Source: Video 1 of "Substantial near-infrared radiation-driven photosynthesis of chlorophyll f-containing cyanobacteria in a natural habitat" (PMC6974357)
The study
The authors combine pigment imaging, confocal microscopy and O2 imaging on pieces of intertidal beachrock from Heron Island (Great Barrier Reef), a porous carbonate rock colonised by cyanobacterial biofilms. Some cyanobacteria make chlorophyll f, which absorbs near-infrared radiation (NIR, about 700-760 nm); their activity in natural habitats was unmeasured.

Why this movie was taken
To map O2 over a vertical cut face of beachrock while NIR is switched off and on again. The face is coated with a thin (<1 mm) agarose layer holding O2-sensitive luminescent nanoparticles and sits in still, N2-flushed (anoxic) seawater at about 23 °C. Actinic light is a 740 nm LED, 28 µmol photons m−2 s−1. Single panel; false colour gives O2 in % air saturation, from black (0) through blue, green, yellow and red to white (50). Images are 5 min apart. The printed label gives minutes in the current light condition and restarts at each switch: it opens at 30 min in NIR, then 35 min of darkness, then 25 min of NIR. Scale bar 0.5 cm.

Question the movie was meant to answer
Does O2 over the beachrock section depend on NIR illumination, and if so where and how fast does it change?

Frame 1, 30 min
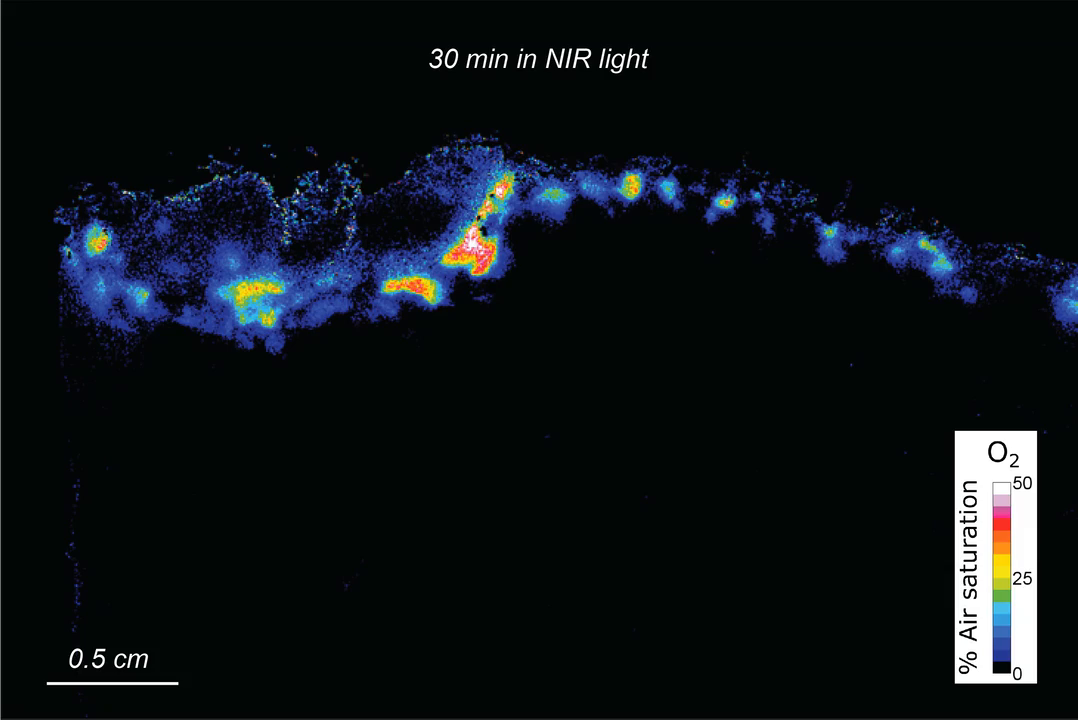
Cyanobacteria living in the pores of this beachrock appear to be making O2 under 740 nm light, in a patchy layer near the rock's outer surface. Known beachrock biofilms stack visible-light users at the top, which take most of the visible light and let NIR through. Beneath them, cells with chlorophyll f, which Heron Island beachrock is known to host (PMC7608106), can use that NIR to drive photosystem II, splitting water and releasing O2. Respiration by the cyanobacteria and other microbes consumes O2, and diffusion carries it into the pores, the agarose and the anoxic water, so each local level reflects production minus these losses.

After 30 min of NIR, the strongest hotspots reach about 25-50% air saturation, while the water and deep rock read near zero. On one flank the main pockets peak about 3.5-5.5 mm straight below the uneven surface, less if measured to the nearest pit wall, with much rock above them poor in O2; a narrow band rises from the largest one toward the surface. Elsewhere a thin beaded row lies within about 1 mm of the surface, two beads reaching about 35% and the others mostly 10-20%. The flushed water is an unlikely source for such buried peaks, so producers are probably clustered in pockets, although trapped O2 could also contribute. The speckle along the outer edge is probably sensor noise. O2 alone does not identify the pigment; switching NIR off will test whether these hotspots need light.

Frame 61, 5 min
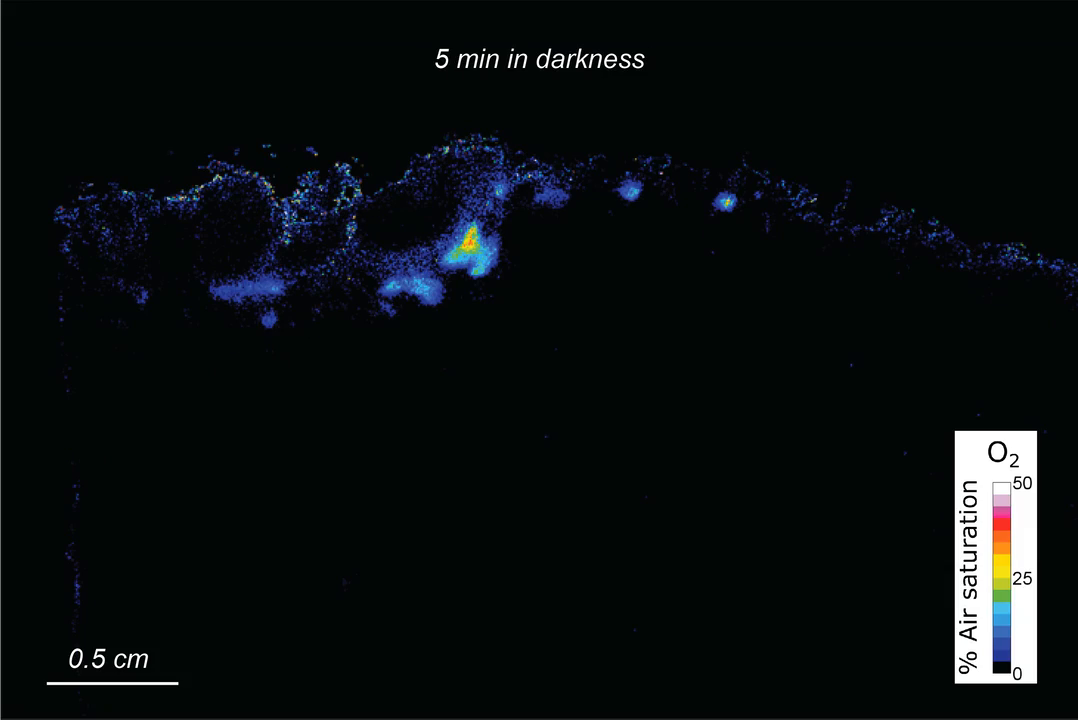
Without NIR, the hotspots lose O2 within 5 min, so their high levels depended on continuing light-driven production rather than a static trapped store. Photosystem II should stop splitting water almost at once in darkness, while respiration and diffusion keep draining what remains. The largest buried pocket falls from nearly 50% to a core of about 25-30%, and the two deep patches beside it drop from roughly 25-40% to about 5-15%. The peak at the far flank and most of the beaded row fall to near zero, although two beads persist, one at about 15% and the other still above 20% in its core, with a weaker trace in a third.

No surrounding halo gains O2 as the pockets fade, which fits respiration, but loss through the thin agarose into anoxic water could look the same: diffusion across 1 mm takes only minutes. The uneven decline probably reflects different starting stores, respiration rates and exchange. The outer-edge speckle barely responds, supporting its reading as noise.

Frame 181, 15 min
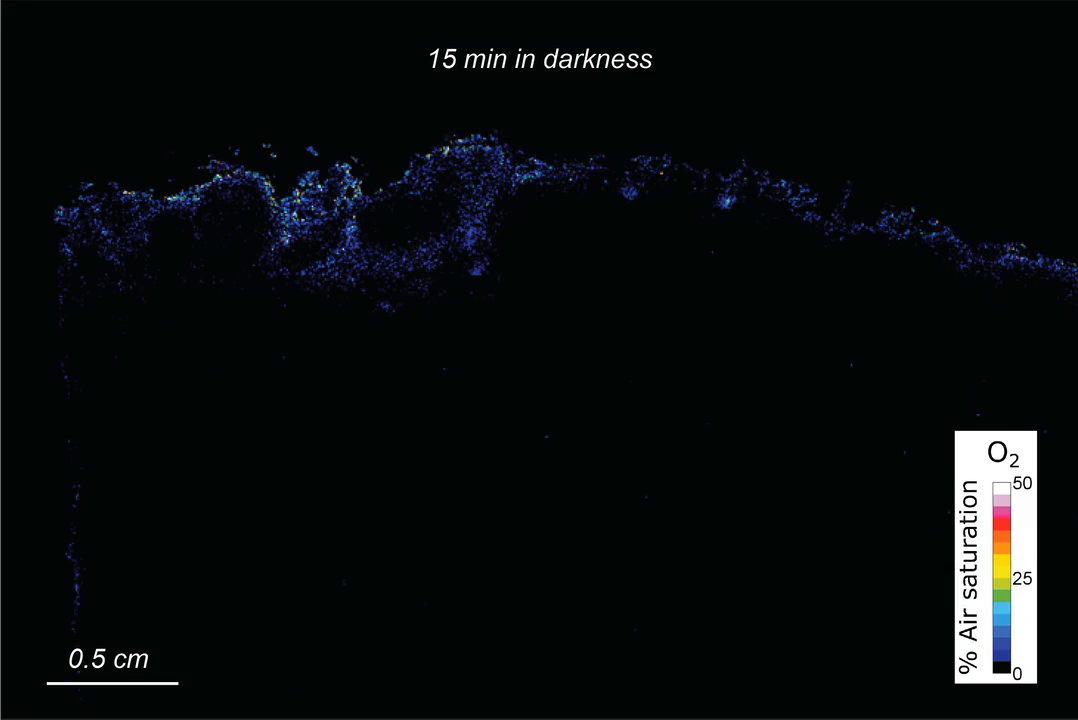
Respiration and diffusion have now emptied nearly all the O2-producing pockets, showing that the community keeps no lasting O2 reserve once photosystem II stops. The largest buried pocket falls from a core of 25-30% to roughly 10-15% after 10 min of darkness, then almost merges with the background by 15 min. It loses less O2 in each step, as expected if loss weakens with the remaining O2. Yet the fraction lost does not shrink: its inner region loses a bit over half in each of the first two steps and about four fifths in the third. Simple diffusion down a fading gradient would take a steady fraction, so respiration that is partly saturated at high O2 probably contributes, although traces below about 3% read as zero and exaggerate the last step.

The deep patches beside it, which held less, disappear sooner, the farther one by 10 min. One near-surface bead fades more slowly: its O2 retreats from the rim to a narrow core that still holds about 15%, although the large pocket held as much or more at 5 min. Store size alone therefore does not set persistence; this bead's pore probably has weaker respiration or poorer exchange. The fine speckle between former pockets remains and most likely reflects sensor noise rather than dark O2 production.

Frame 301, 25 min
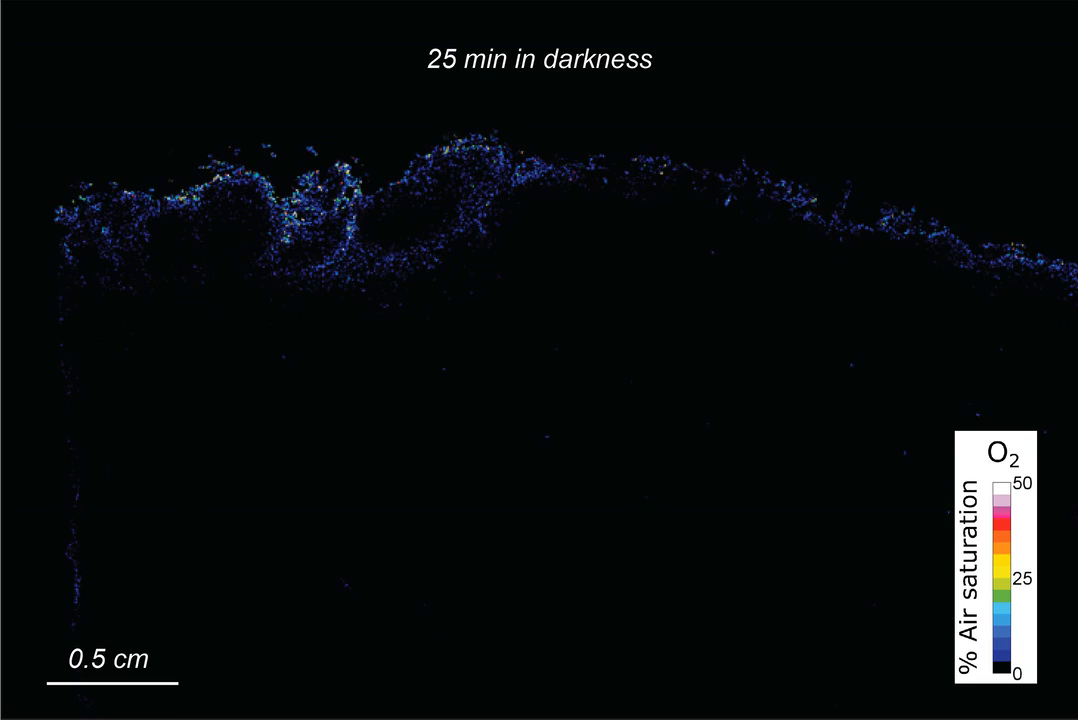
Respiration and diffusion have drained almost all of the remaining O2, leaving the biofilm layer close to anoxic, with one exception. The slow near-surface bead loses its rim, but a sliver about 0.4 mm long still reads about 10% at 20 min and has hardly weakened at 25 min. Loss there has nearly stalled, as it could in a sealed pore or gas space with few respiring cells. The sliver is so small that a local fault in the sensor layer is also possible.

The fainter bead farther along the row and the last trace at the foot of the largest buried pocket vanish, mostly by 20 min, and little else changes afterward. The weak signal around that pocket thins as well, so some of what I called noise between pockets was probably leftover O2 of a few percent. The outer-edge speckle hardly changes and still fits noise. Apart from the sliver, this is a clean baseline for restoring NIR. In other microbial mats, cyanobacteria ferment stored carbohydrate once dark O2 runs out (PMC3935151); these cells may do the same, but O2 maps cannot show it.

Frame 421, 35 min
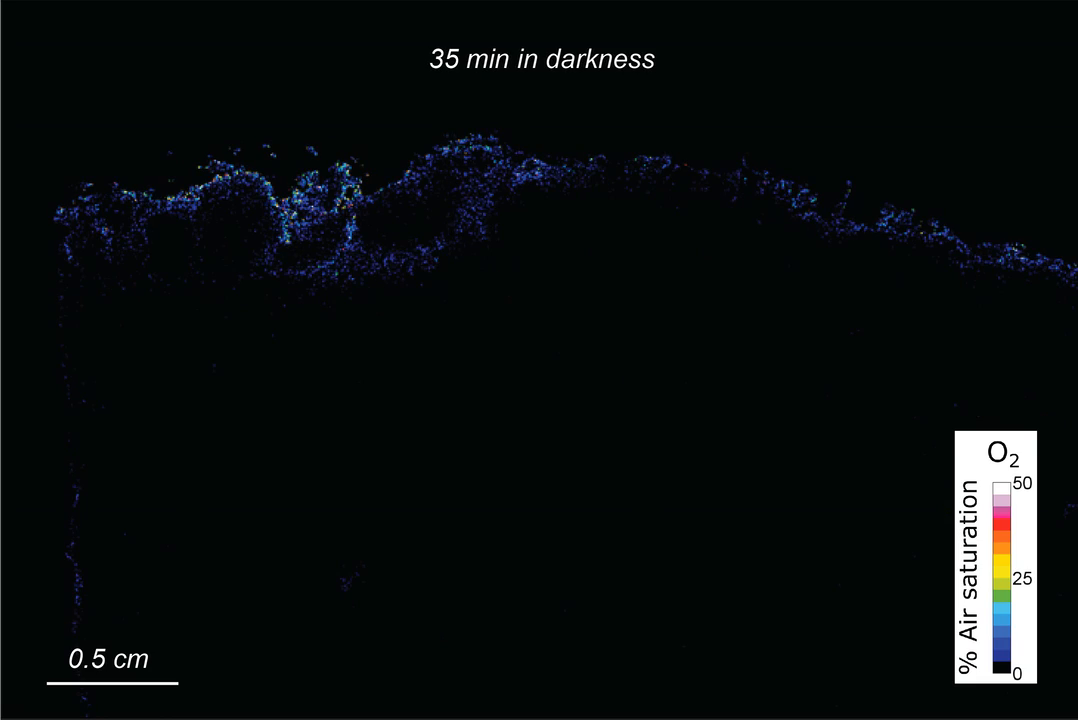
The biofilm community stays near anoxic through the last 10 min of darkness, and its last holdout empties. The sliver in the slow near-surface bead still reads about 10% at 30 min, as it did at 20 and 25 min, then drops below 3% by 35 min. So long a plateau followed by a sudden loss does not look like steady respiration; a small trapped O2 or gas store giving way is one guess, and a change in the sensor map is another, since faint fixed grains deep in the rock vanish in the same image. Elsewhere the drawdown was essentially complete by about 20-25 min, no pocket regains O2, and no measurable O2 is leaking back from the water. Values below about 3% all read as zero, so cells could still be respiring on unseen traces, and the N2-flushed bath would also hold this floor.

Speckle beneath the surface thins slightly in places, too little to separate a last trace of O2 from sensor noise. The bright grains along the outer edge and pit walls persist. Real O2 in such thin, exposed spots should have diffused away long ago without a source, which strengthens the noise reading. With this floor steady, any pocket that refills under NIR would point to renewed photosynthesis there.

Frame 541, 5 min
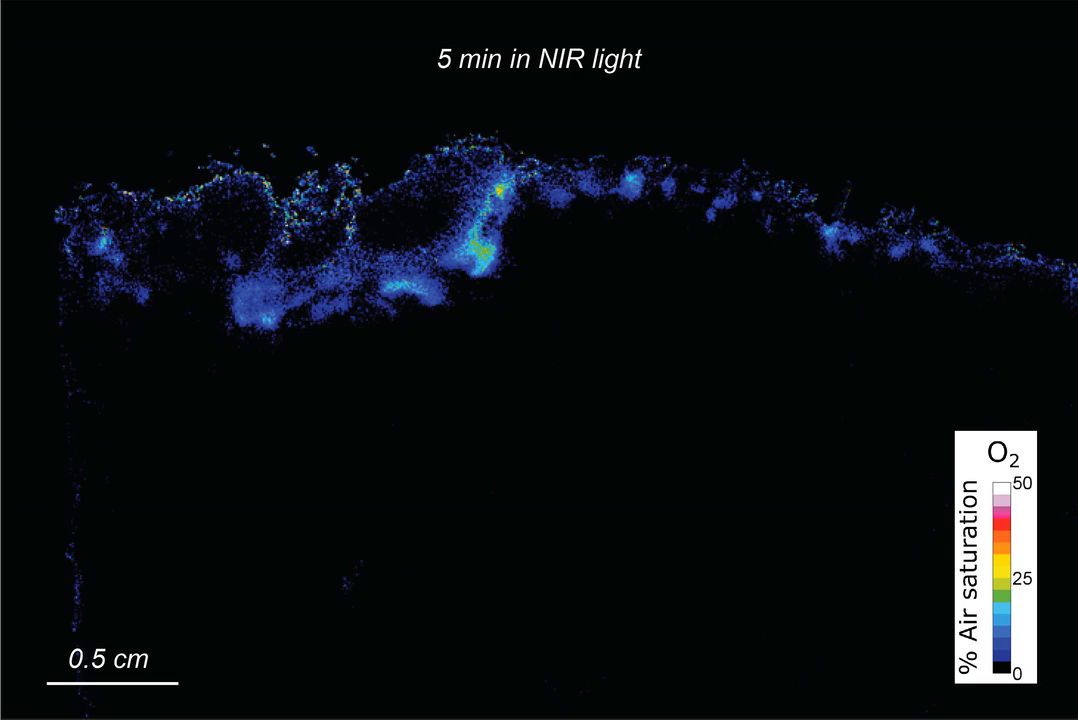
NIR has restarted photosynthesis in the same pockets that emptied in darkness: photosystem II is again releasing O2 faster than respiration and diffusion remove it. A trace of a few percent already marks the largest buried pocket and its neighbours at the 0 min label, probably because that image was taken just after the switch. By 5 min the largest pocket's core holds about 20%, a spot higher along the same band reaches about 25-30%, and the adjacent deep patches hold about 5-15%. The far flank and beaded row also refill, mostly to 5-15%.

O2 peaks inside the buried pockets while the water stays near zero, so the cells there must be the source. Their photosynthetic machinery evidently survived the anoxic spell and needed little reactivation. Chlorophyll a absorbs little at 740 nm, so chlorophyll f is the likely antenna, though O2 cannot prove it. Most pockets remain below their initial levels, so production and loss have probably not yet balanced. The edge speckle hardly changes, again suggesting noise.

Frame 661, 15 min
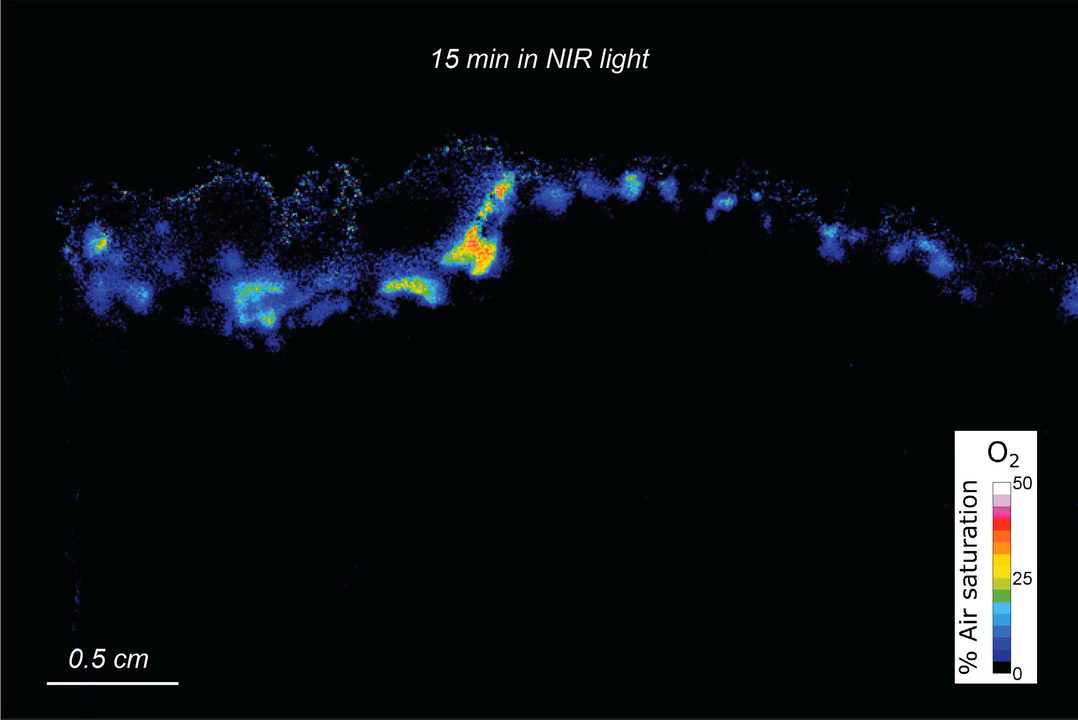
Photosystem II keeps adding O2 faster than respiration and diffusion remove it, but the margin is shrinking as the pockets fill. The largest buried pocket climbs from about 20% to 25-30% by 10 min and roughly 30-35% by 15 min, smaller gains than in its first 5 min of NIR. A nearly steady source with losses that rise with local O2 would give this curve. A fall in photosynthesis itself is possible, but nothing here requires it.

The nearer deep patch reaches about 25%. The farther one resolves into two O2-rich strips of about 15-25% around a poorer middle, suggesting that its producers are unevenly packed. The far flank's core also reaches about 25%, while most surface beads stay below 20%, probably because they hold fewer producers or lose O2 faster to the water.

Faint fringes widen around several pockets by 10 min, as expected from outward diffusion, though weak local production could contribute. They stop widening at 15 min, but the edge grains, which have not followed the light, also drop by about half in that image. The 15 min map therefore probably under-reads weak signals, and the pause in the fringes need not be biological.

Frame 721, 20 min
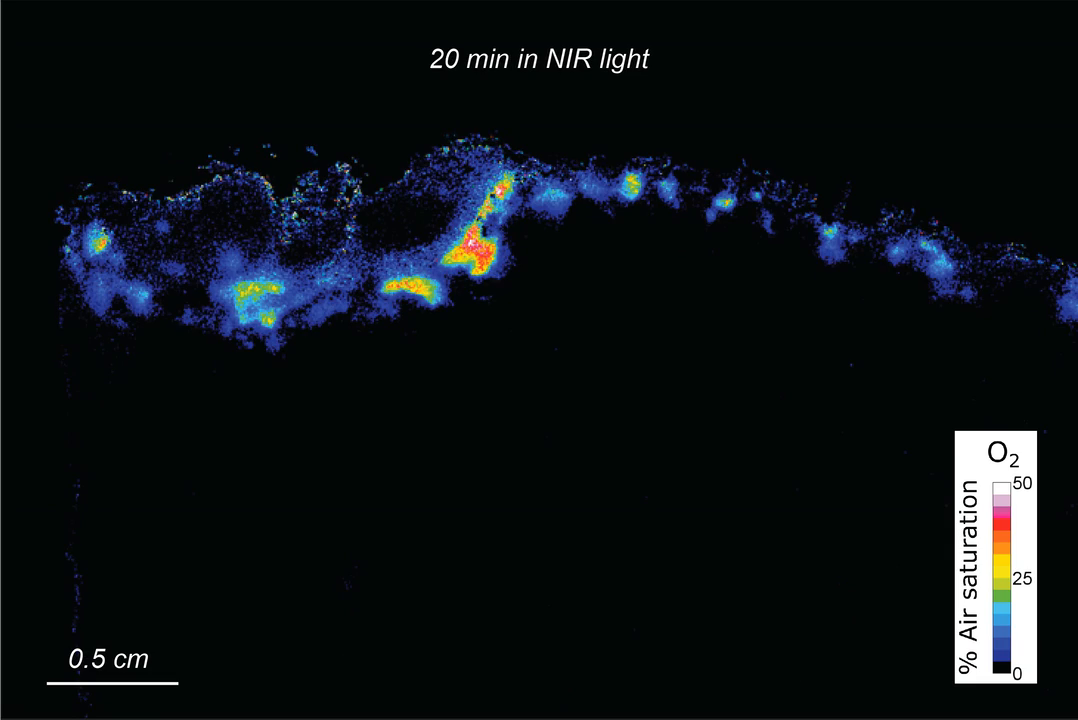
Photosystem II in the buried pockets is still outpacing respiration and diffusion after 20 min of NIR. The largest pocket's core rises from about 30-35% to 35-45%, with its hottest points near 50%, and the top of the same band reaches 40-45%. Its inner region gained about 12 points in the first 5 min, about 9 in the next, and 5-6 in each step since, so the margin has narrowed without closing.

In darkness this pocket lost over half its O2 every 5 min. If losses always took a fixed fraction of the O2 present, a constant source should be levelling off by now. Respiration that saturates at high O2 removes the same pool faster than a constant source can rebuild it, so a steady photosynthetic rate can account for both curves. Production that is still rising as carbon fixation activates, or losses that ease as reduced products of the anoxic spell are oxidised, remain possible, but neither is needed. A low-O2 fringe now reaches from the band toward the rock surface and fills in between the deep patches, probably by diffusion, although weak signals everywhere read low in the previous map and exaggerate this step.

The deep patches rise to about 20-33%. Most surface beads gain as well, two to about 25% and the weaker ones by 1-4 points, so their slow rise is small in amount but similar in proportion.

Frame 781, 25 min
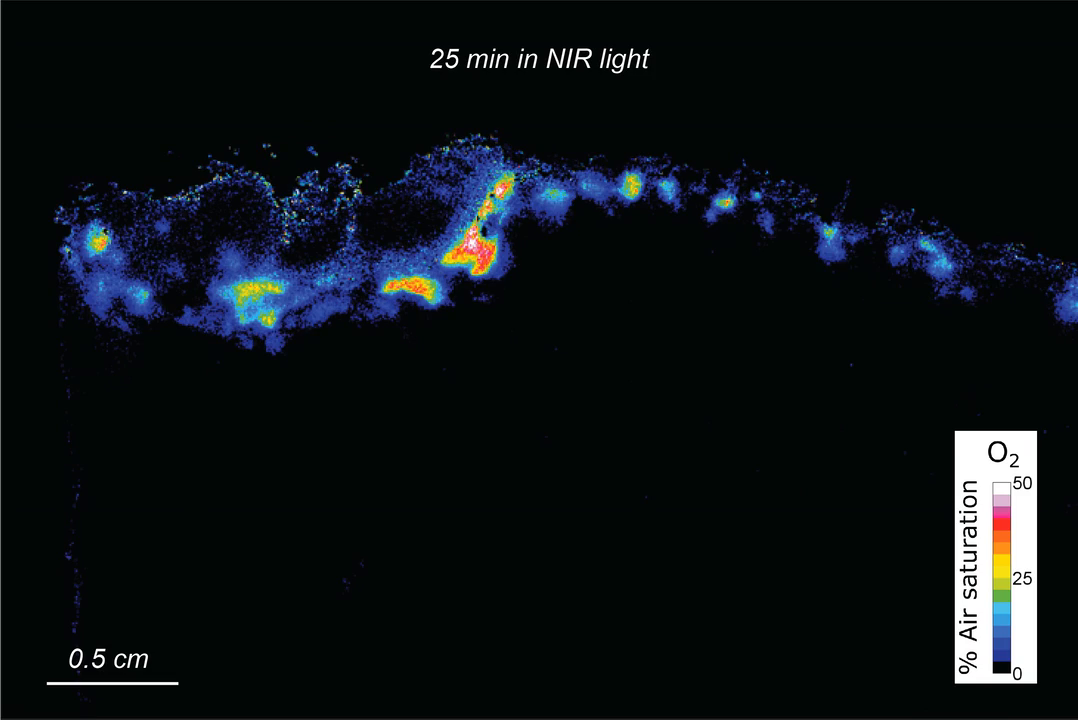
Photosystem II has nearly restored the O2 pattern seen before darkness, with production now only modestly ahead of losses in the deep pockets. The largest pocket's core edges up to about 40-50%, though values above the 50% ceiling would be hidden. The nearer deep patch reaches about 30-38%, and the far flank's core reaches 30-35%. Most surface beads also gain another 1-3 points and stand at about 85-100% of their starting levels, much as the deep pockets do. The beads far down the sloping end lag at roughly 65-80%, so the layer as a whole has not fully settled.

Low O2 now links more of the spaces around and beneath the deep patches, probably by diffusion from the cores, although sparse producers could contribute. The rock below and the water stay near zero.

O2 in this layer therefore depends reversibly on NIR: most pockets emptied within 15 min and largely refilled within 25. The same sites light up again, as expected if fixed colonies of cyanobacteria are the source. Chlorophyll f remains the likely antenna, but chlorophyll d is a real alternative: Acaryochloris absorbs most near 710 nm, yet some strains reach about 760 nm (PMC13251853), and genetic data point to Acaryochloris in an enrichment from Heron Island beachrock (PMC7608106). Only pigment data can settle it.

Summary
Cyanobacteria in beachrock pores split water with photosystem II and release O2, while community respiration and diffusion into the anoxic water remove it. Local O2 shows the balance. After 30 min of NIR, the strongest pockets held about 25-50% air saturation. The main ones peaked about 3.5-5.5 mm straight below the surface on one flank, while a beaded row, mostly 10-20%, lay within about 1 mm of it elsewhere. When NIR stopped, the largest pocket lost a little over half its O2 in each of the first two 5 min steps and nearly all by 15 min. A sliver in the slowest near-surface bead still read about 10% at 30 min and was gone at 35 min. When NIR resumed, the same sites refilled: the largest pocket's core reached about 20% at 5 min, 30-35% at 15 min and 40-50% at 25 min, close to the starting map. The producers are therefore probably fixed colonies that resume photosynthesis promptly after anoxia. Chlorophyll f is their likely antenna, but O2 imaging does not identify it, and chlorophyll d in Acaryochloris could contribute.

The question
Yes: O2 in the rock's outer layer depends on NIR, and the movie shows this clearly for one section through one off-on cycle. The 30 min NIR, 15 and 35 min dark, and 15 and 25 min NIR frames show pockets full, nearly empty, empty, then refilled in the same places, while the water and deeper rock stay near zero. Loss and recovery both show within 5 min; most pockets empty in 15 min and nearly refill in 25. Speed is answered only partly: 5 min sampling misses the first changes, O2 below about 3% reads as zero, and net O2 mixes production, respiration and diffusion. The movie cannot prove which pigment or species is responsible.

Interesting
1. The largest pocket refills more slowly than it drains. A constant source with loss in fixed proportion to O2 should be nearly level by 15 min, yet the pocket keeps rising to 25. Respiration that saturates at high O2 would give both curves with no change in photosynthesis; activation of photosynthesis or oxidation of reduced products could add to it. Sure of the mismatch, moderately sure of the simplest cause. Test: O2 microsensor light-dark shifts at several starting O2 levels, with variable chlorophyll fluorescence.

2. One near-surface bead outlasts pockets that started with more O2, and its core stalls near 10% from 20 to 30 min before vanishing. Its pore may have weak respiration or a sealed or gas-filled space, though a local sensor fault is possible. Fairly sure of the persistence, unsure of the cause. Test: tomography of the pore, and dark decay with a respiration inhibitor and a fresh sensor coat.

3. Much of the rock above the deep pockets stays O2-poor under NIR. It may be dense carbonate, or hold visible-light cyanobacteria that respire but cannot use NIR. Sure of the pattern, unsure of the reason. Test: image O2 under visible light and match it to pigment maps of the same face.

